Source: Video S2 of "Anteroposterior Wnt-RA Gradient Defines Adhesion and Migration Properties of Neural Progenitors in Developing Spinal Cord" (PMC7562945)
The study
The authors take neural progenitor cells (NPCs) from different head-to-tail levels of the mouse embryonic neural tube, grow them in culture, and test whether cell-cell adhesion and movement depend on the level of origin, and what role Wnt and retinoic acid signalling have.

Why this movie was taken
It is part of the basic description of migration in untreated cells. NPCs from the brachial or the tail level (embryos probably E12; not stated for this movie) were grown as a monolayer and scratched to leave a cell-free gap. Imaging is label-free transmitted light, with no fluorescent marker, on a JuLI Stage with a 10x objective at 37°C and 5% CO2. Images were taken every 10 min for 24 h; no clock or scale bar is visible in the frames seen. The frame is a central strip with black sides: brachial cells come first and tail cells later, apparently one after the other, each named by a label at the top. The gap runs horizontally, with cells above and below.

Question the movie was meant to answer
How do individual NPCs from the brachial and tail levels move after a scratch, and does their manner of movement differ?

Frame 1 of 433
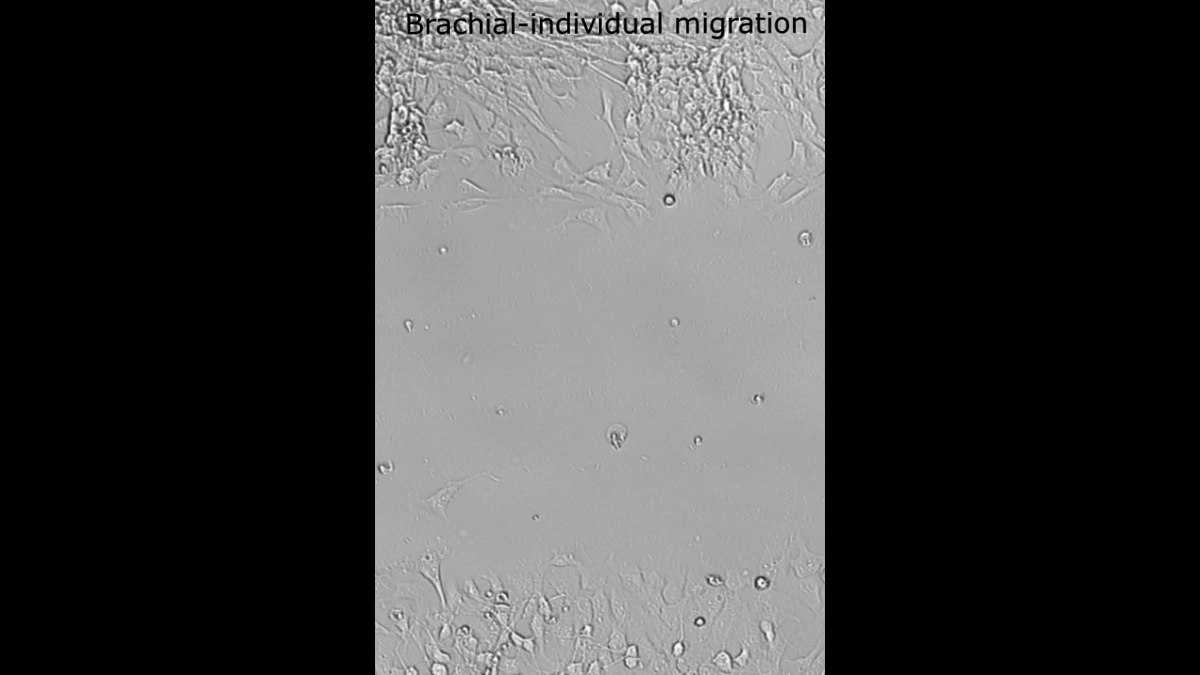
These cells are brachial neural progenitors, the dividing cells that in the embryo form the neuroepithelium of the neural tube, polarised along its apicobasal axis and joined apically by cadherin-based junctions. In a flat culture they attach to the substrate, and a scratch gives those at the border a free side. In other scratched cultures, such cells push out actin-driven lamellipodia, grip through integrins and pull forward, while their junctions decide whether they advance as a sheet or singly. The experiment asks whether that balance between adhesion and movement differs between brachial and tail cells, with Wnt and retinoic acid as candidate regulators.

At the start the gap is open and nearly cell-free, but the brachial borders are already loose. Many border cells are spread, spindle-shaped or multipolar, with thin processes and bare substrate between them, and one elongated cell lies detached ahead of the lower margin. It may have migrated there or survived the scratch; a single frame cannot tell. Contact is uneven: behind the upper margin some cells are packed into dense clumps, probably piled up, beside sparse, stretched neighbours. Small round bodies in the gap are probably dead or dislodged cells. Direction and speed of movement cannot yet be judged.

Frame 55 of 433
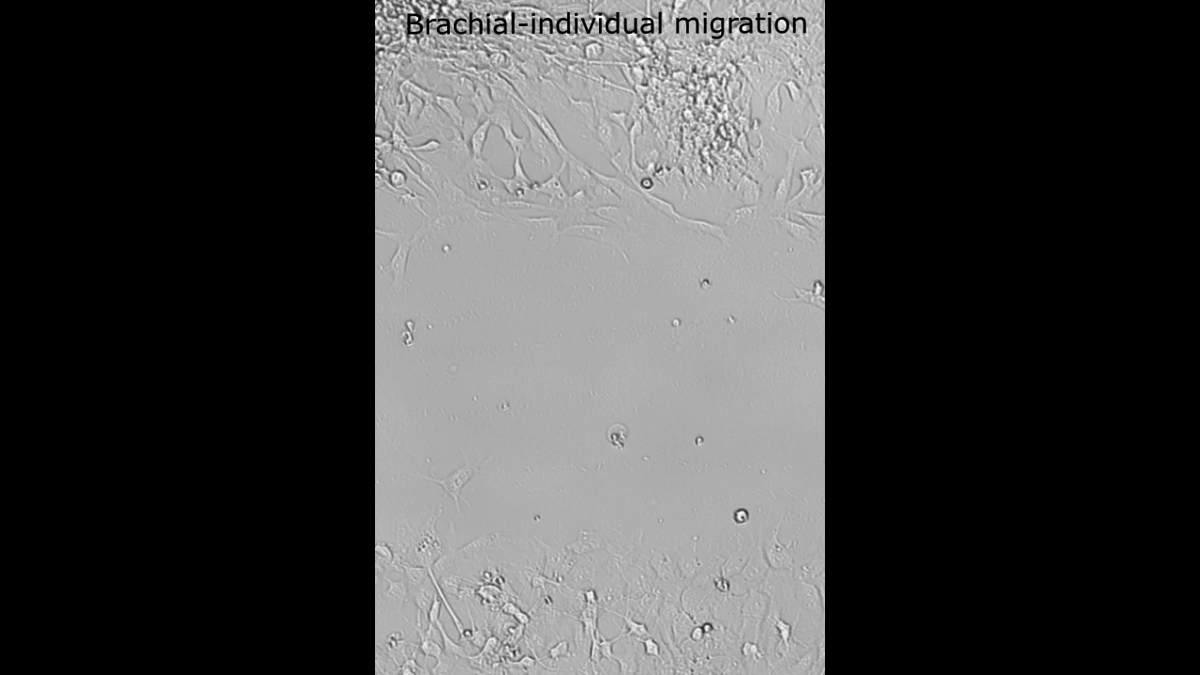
Brachial border cells are motile but poorly directed, so their activity closes little of the gap over this interval. At the upper border several cells stretch along the edge into a thin, end-to-end line. Part of it later swings obliquely into the free space, while a few neighbours extend processes or step forward separately. These contacts look loose and temporary, probably too weak to make the cells advance as one sheet.

The lone cell near the lower margin is alive and attached: it elongates, rounds up, elongates along another axis and becomes multipolar, yet makes little net progress. Its protrusions probably compete without one front winning, perhaps because it lacks neighbours to bias its polarity. Another spread cell lies isolated in the gap near the upper border, carrying or incorporating a rounded body.

Behind the upper border one clump loosens or moves out of view, leaving spread cells, whereas the other stays compact, so cohesion varies even within this population.

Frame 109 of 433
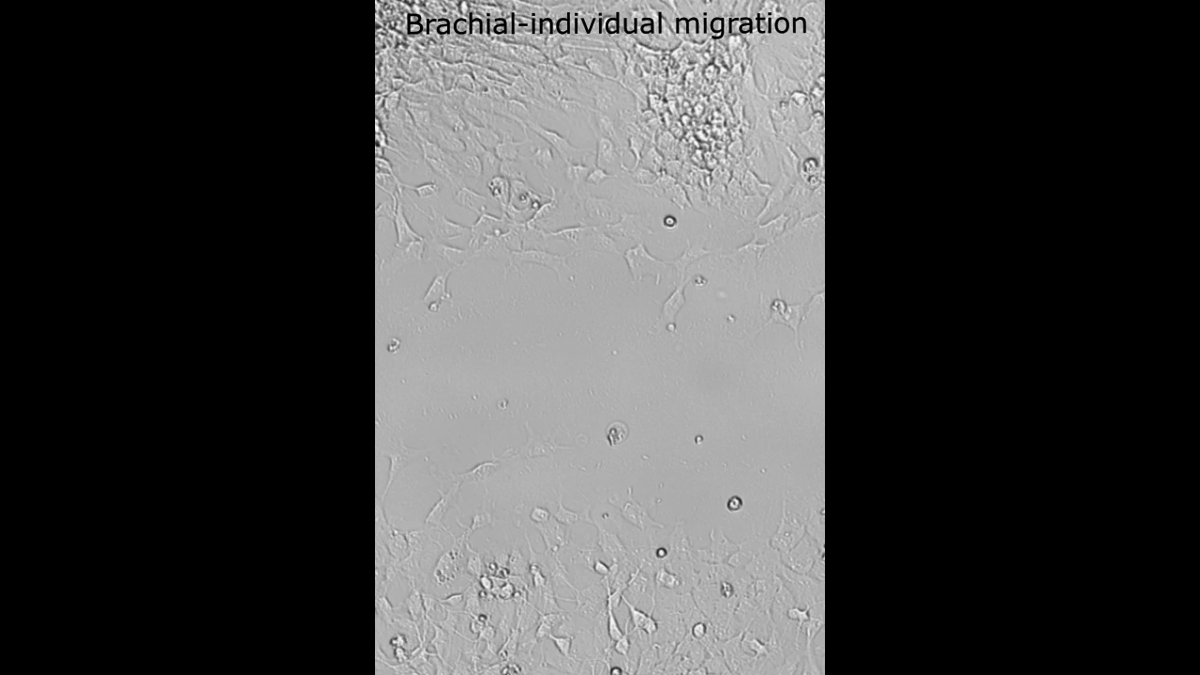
The brachial cells now make net progress from both sides, mainly through individuals that step ahead of their neighbours. Near the compact clump, the end-to-end line first bends into the gap behind one cell with a forward process, then straightens as other cells spread beyond it. By the end it has loosened into separate multipolar and spindle-shaped cells, one well in front and tethered at most by thin processes. This supports the idea that contacts form and release quickly, probably because junctions yield to each cell's own traction.

At the lower margin, multipolar cells emerge into the free space early in the interval, draw level with the lone cell, and one passes it before the end. The lone cell meets a neighbour through a thin process yet still gains almost no ground, so isolation alone does not explain its poor progress. The clump stays compact, but cells along its gap-facing edge flatten and spread, so strong local cohesion coexists with dispersal. Behind the lower border a smooth, rounded cell becomes a pair that soon loses its rounded form, probably a division, so proliferation may add to the crowding that helps drive the advance.

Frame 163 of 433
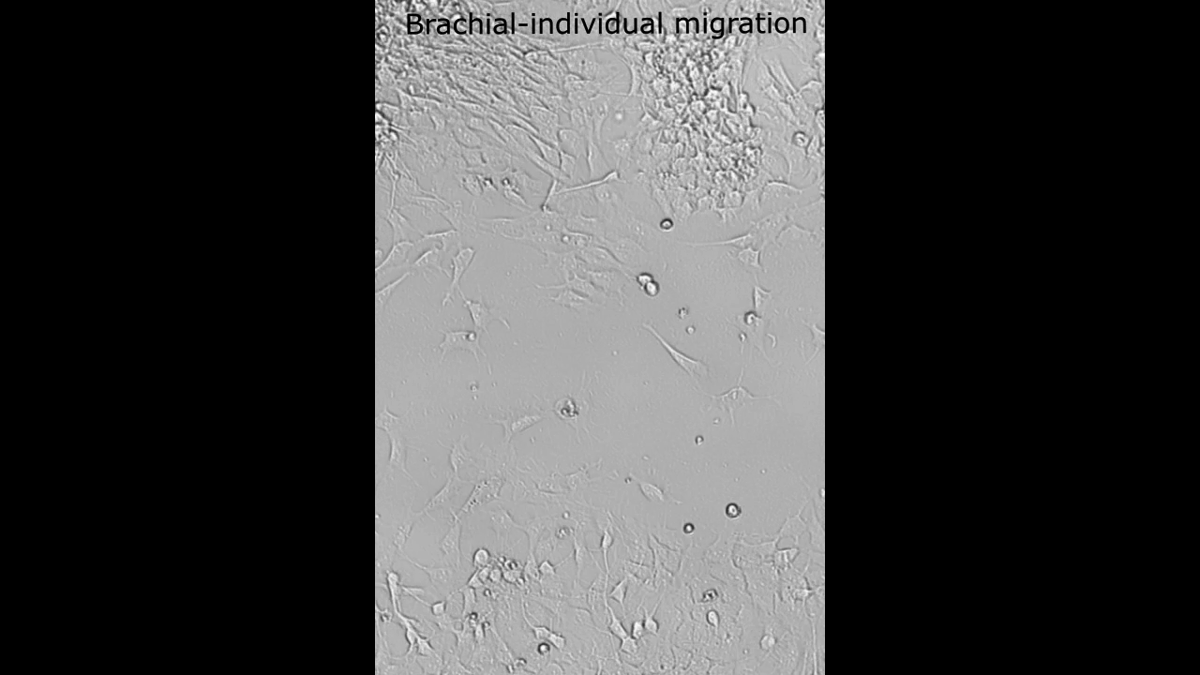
The brachial cells are narrowing the gap by scattering into it, and bare substrate remains between the leaders. From the upper border, a spindle-shaped and a multipolar cell now lie deep in the gap without visible neighbour contact, so each must make its own traction. From the lower side, one cell reaches a granular body that had lain still in the gap and the body then moves with it; a second cell joins this pair, touches it and parts again.

Near the compact clump, contacts reform and fail again: separate cells rejoin into a thin arc, which stretches and links to a cell ahead. The link then breaks, leaving one cell with a long trailing process. This strengthens the view that junctions form but yield under traction.

Several cells round up and become doublets: one at the clump's edge and two near the upper front, of which one is still rounded at the end. These are probably divisions, so proliferation adds cells while others migrate, though its share of the closure is unknown. Behind that border, elongated cells lie increasingly parallel, pointing obliquely toward the gap; probably crowding aligns them without making a sheet. The clump stays packed and its edge advances only slightly.

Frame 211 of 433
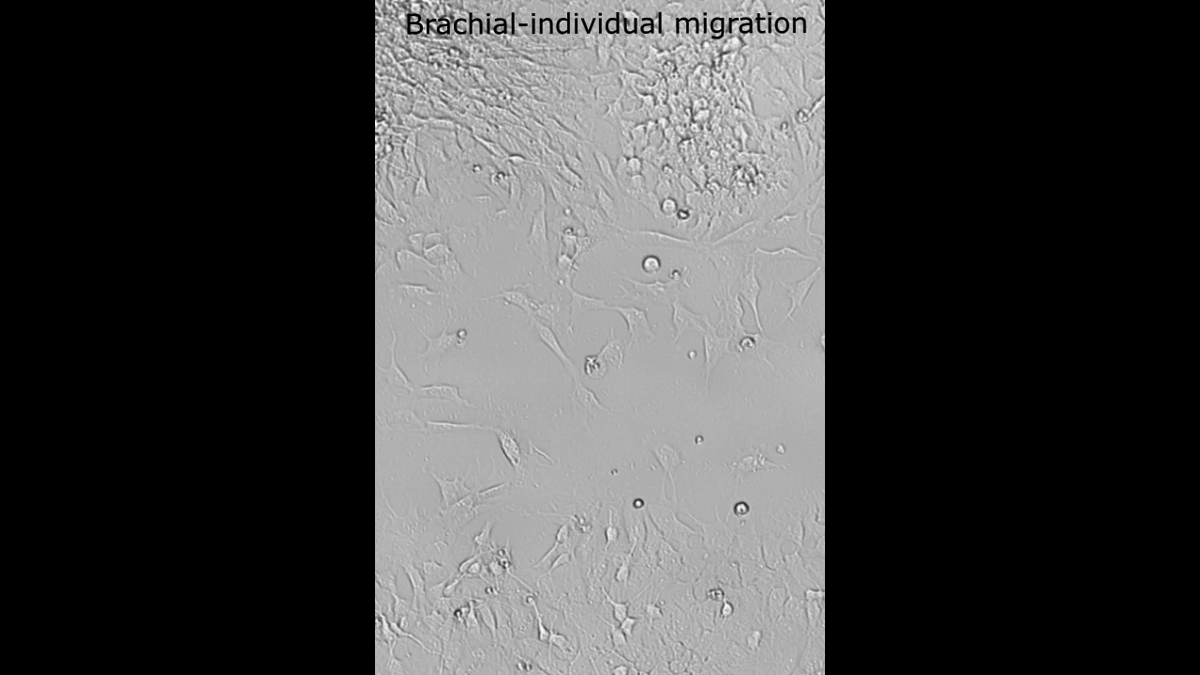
The brachial cells keep filling the gap as a loose, branching network whose links are repeatedly made and lost. The spindle-shaped leader first stretches into a chain joining the upper border to the multipolar cell ahead. The chain then breaks: its rear part shortens back toward the border, while the front cell stays isolated nearer the opposite side. Contact therefore transmits some pull but probably cannot hold against opposing traction. New end-to-end pairs form later, one pointing deep into the gap.

The spread cell carrying the granular body, which appears to come from the lower side, keeps crossing the gap alone until cells advancing from the upper border reach it. A single brachial cell can therefore persist in one direction without neighbours, although others do not.

The earlier doublet flattens into the surrounding cells, supporting division. Other cells round up briefly at the clump's edge, probably for mitosis, and a large rounded cell now sits in the gap; proliferation likely adds cells alongside migration. The clump itself broadens and loosens at its margins, though its core stays packed. The gap remains open.

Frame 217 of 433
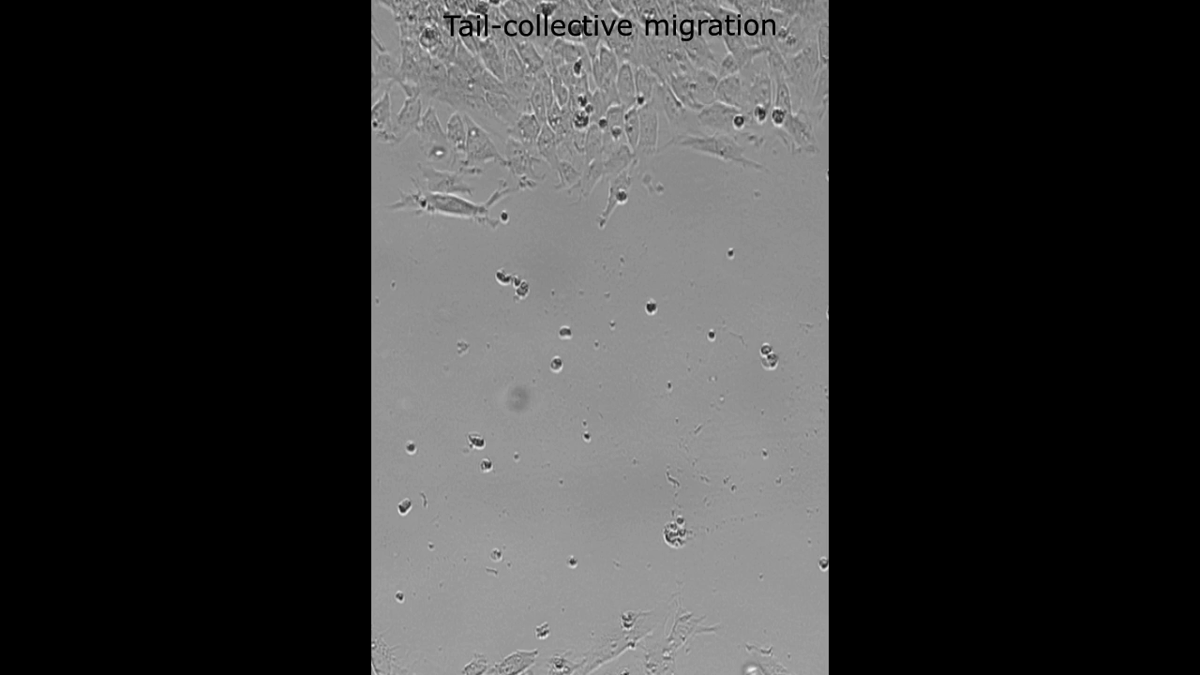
The movie now turns to a second culture, so the reopened gap is a fresh scratch in tail progenitors, not brachial cells retreating. Tail cells come from the late-forming caudal neural tube, developmentally younger than the brachial level; in embryos, caudal tissue generally has stronger Wnt and weaker retinoic acid signalling, which could alter adhesion.

Behind the upper border, tail cells are broad and flat and mostly meet along shared boundaries, with far less bare substrate than among the brachial cells. That suggests more extensive junctions, though higher density or a fresher scratch could also explain it. The border is not perfectly sealed: one large spindle cell with branched ends lies just ahead, another cell points into the gap while its rear stays near the sheet, and a third stretches along the edge. At the lower border only a few thinly spread cells are in view. Whether neighbours stay together as they advance cannot yet be judged, and this gap looks wider than the brachial one, so closure alone would be a poor comparison.

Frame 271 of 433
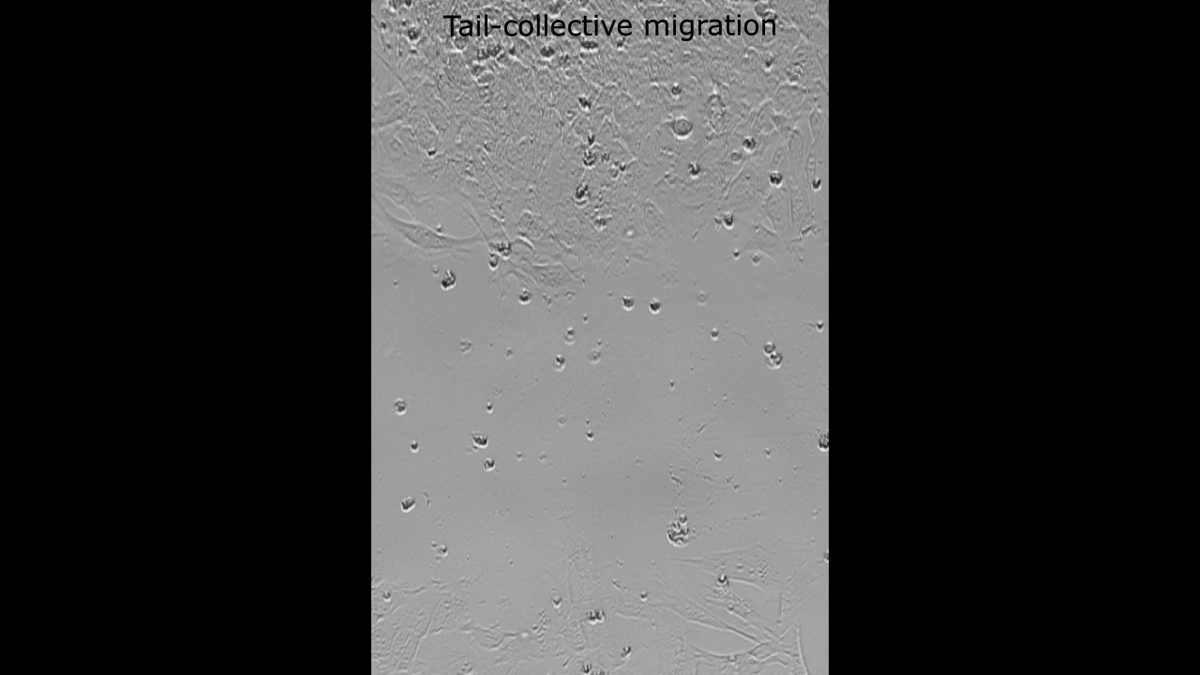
The tail progenitors advance mainly as a connected sheet. The upper border moves clearly into the gap and no cell is seen breaking away for long, unlike the isolated brachial leaders. The cell that pointed forward at the start is soon overtaken and absorbed as neighbours spread beside it, and the front also draws level with the spindle cell that lay ahead.

The front is uneven: one lobe leads, leaving a bay beside it, and broad, thin lamellae then fill much of that bay. Leading cells keep neighbours beside or behind them, so junctions probably hold under traction and pass pull and direction through the group. Cells behind remain crowded without large holes opening, suggesting that followers move up too, although spreading, crowding and proliferation could contribute.

At the lower border, very flat cells enter and form a broader, overlapping front, but some spaces persist there. Stronger adhesion fits this behaviour, yet higher starting density remains an alternative.

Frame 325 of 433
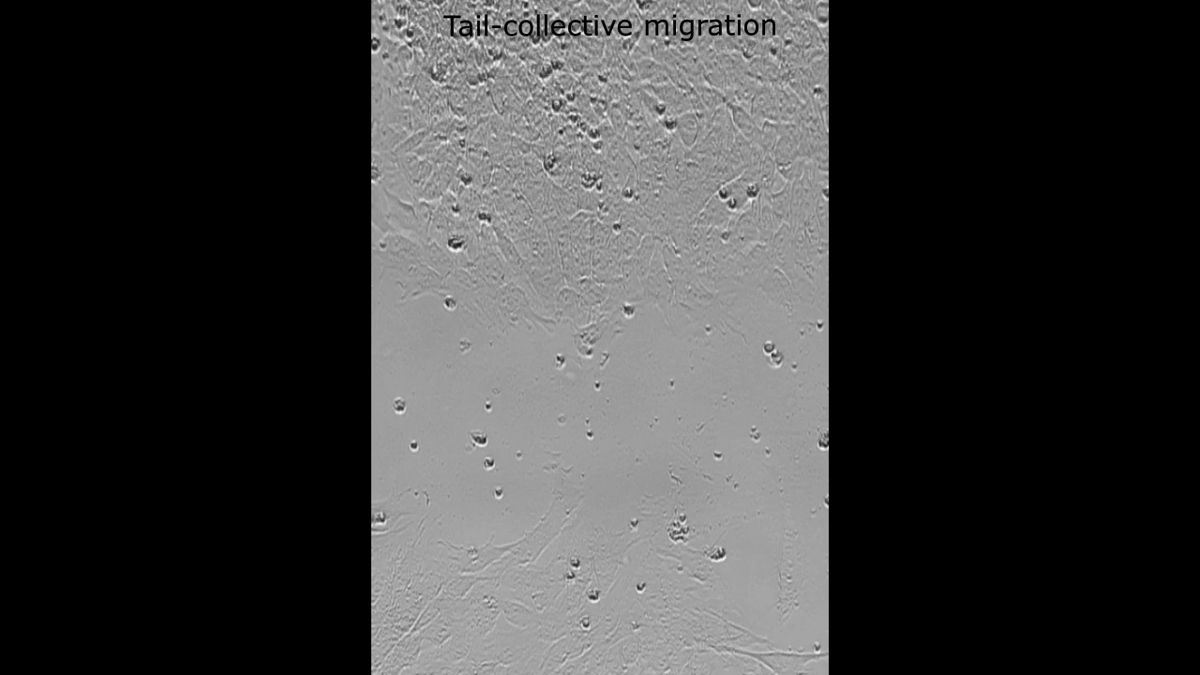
The tail progenitors keep advancing as a joined sheet, and the upper front evens out as it goes. The leading lobe moves further into the gap while cells on both flanks come up beside it, largely filling the earlier bay. The large spindle cell that began ahead holds its place, is overtaken and is no longer distinct, so it becomes part of the sheet.

Several cells within the sheet round up smoothly and then flatten, probably dividing, yet no lasting holes open. Junctions therefore seem to hold while the tissue is pulled and cells are added. At one flank, two granular bodies overrun by the front travel back over the cells, which would fit rearward actin flow in crawling leaders; others stay put or ride forward with the sheet, so this is only a hint that the edge crawls rather than being pushed from behind. At the tip of the lobe, cells begin to gather such bodies from their path.

The lower front is less uniform. Broad, overlapping cells advance on one side behind a stretched leader that stays attached, while elongated cells on the other side draw away, leaving bare substrate. Collective behaviour is thus weaker where cells are sparser, so local density still matters.

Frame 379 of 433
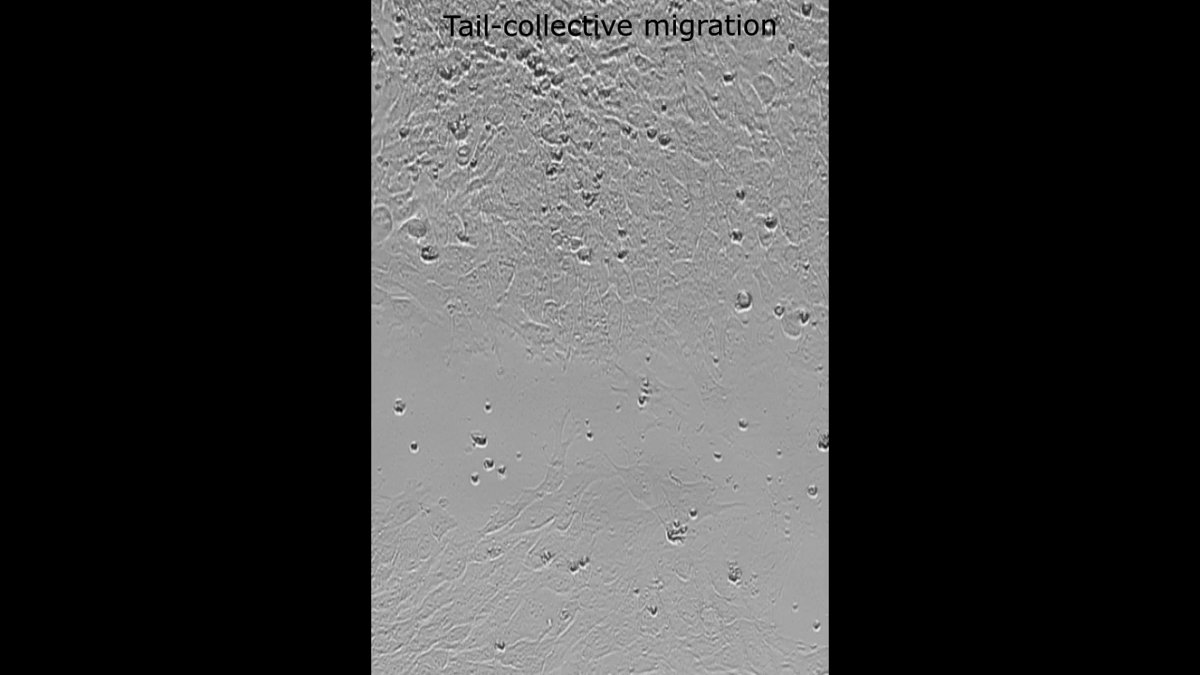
The tail progenitors keep closing the gap as a joined front while dividing within it. The upper border moves forward across almost its whole width. Smooth, rounded cells appear inside the sheet and right at its edge, several become paired bodies, then most flatten back into neighbours without leaving a hole. That strengthens the reading of division: daughters probably stay joined to surrounding cells, so growth adds area without breaking the tissue.

One cell does leave the front. Near the tip of the leading lobe, a cell that has gathered granular bodies, probably debris in its path, rounds up, spreads again just ahead and drifts along the front as a multipolar cell, linked at most by thin processes. It stays close to the sheet, so tail cohesion is strong but not absolute.

The lower front also advances, led by a spindle-shaped cell with neighbours close behind. Paired round cells suggest division here too. Flat cells partly refill the sparse side, but spaces persist, in keeping with a density effect.

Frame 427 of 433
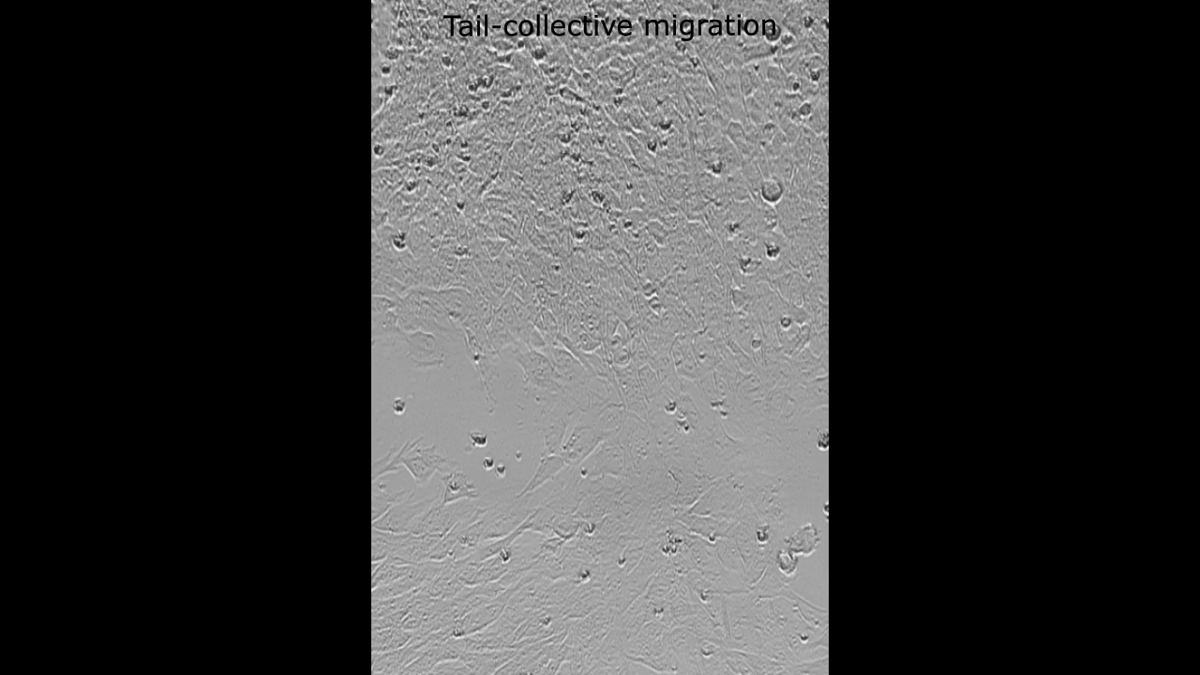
The tail fronts are now joining: the leading lobe of the upper sheet meets flat cells spreading from the lower border, so very flat cells bridge the middle of the gap while bare bays remain on either side. The lower leader gains no net ground: its tip extends and withdraws about the same place from the start of the interval, while bare substrate still lies ahead of it. Its stall therefore begins before visible contact, so contact inhibition of protrusion cannot be its first cause, although it may hold the fronts once they meet. Followers draw up beside it, and the final approach comes from the upper sheet and from cells spreading sideways. New junctions probably form at the bridge but are not visible.

Smooth rounded cells appear along the upper edge and soon flatten again without leaving a lasting break, so dividing cells probably keep their contacts. The granule-bearing cell that drifted ahead is caught up by the front and rejoins the sheet.

Cohesion still varies. One slender cell reaches into the bay from the upper edge, and multipolar cells stand loosely ahead of the lower one. On the sparse side, a granular cell becomes two irregular rounded bodies, either dividing or dying. Overall, tail cells advance together where brachial cells scattered, but density remains uncontrolled.

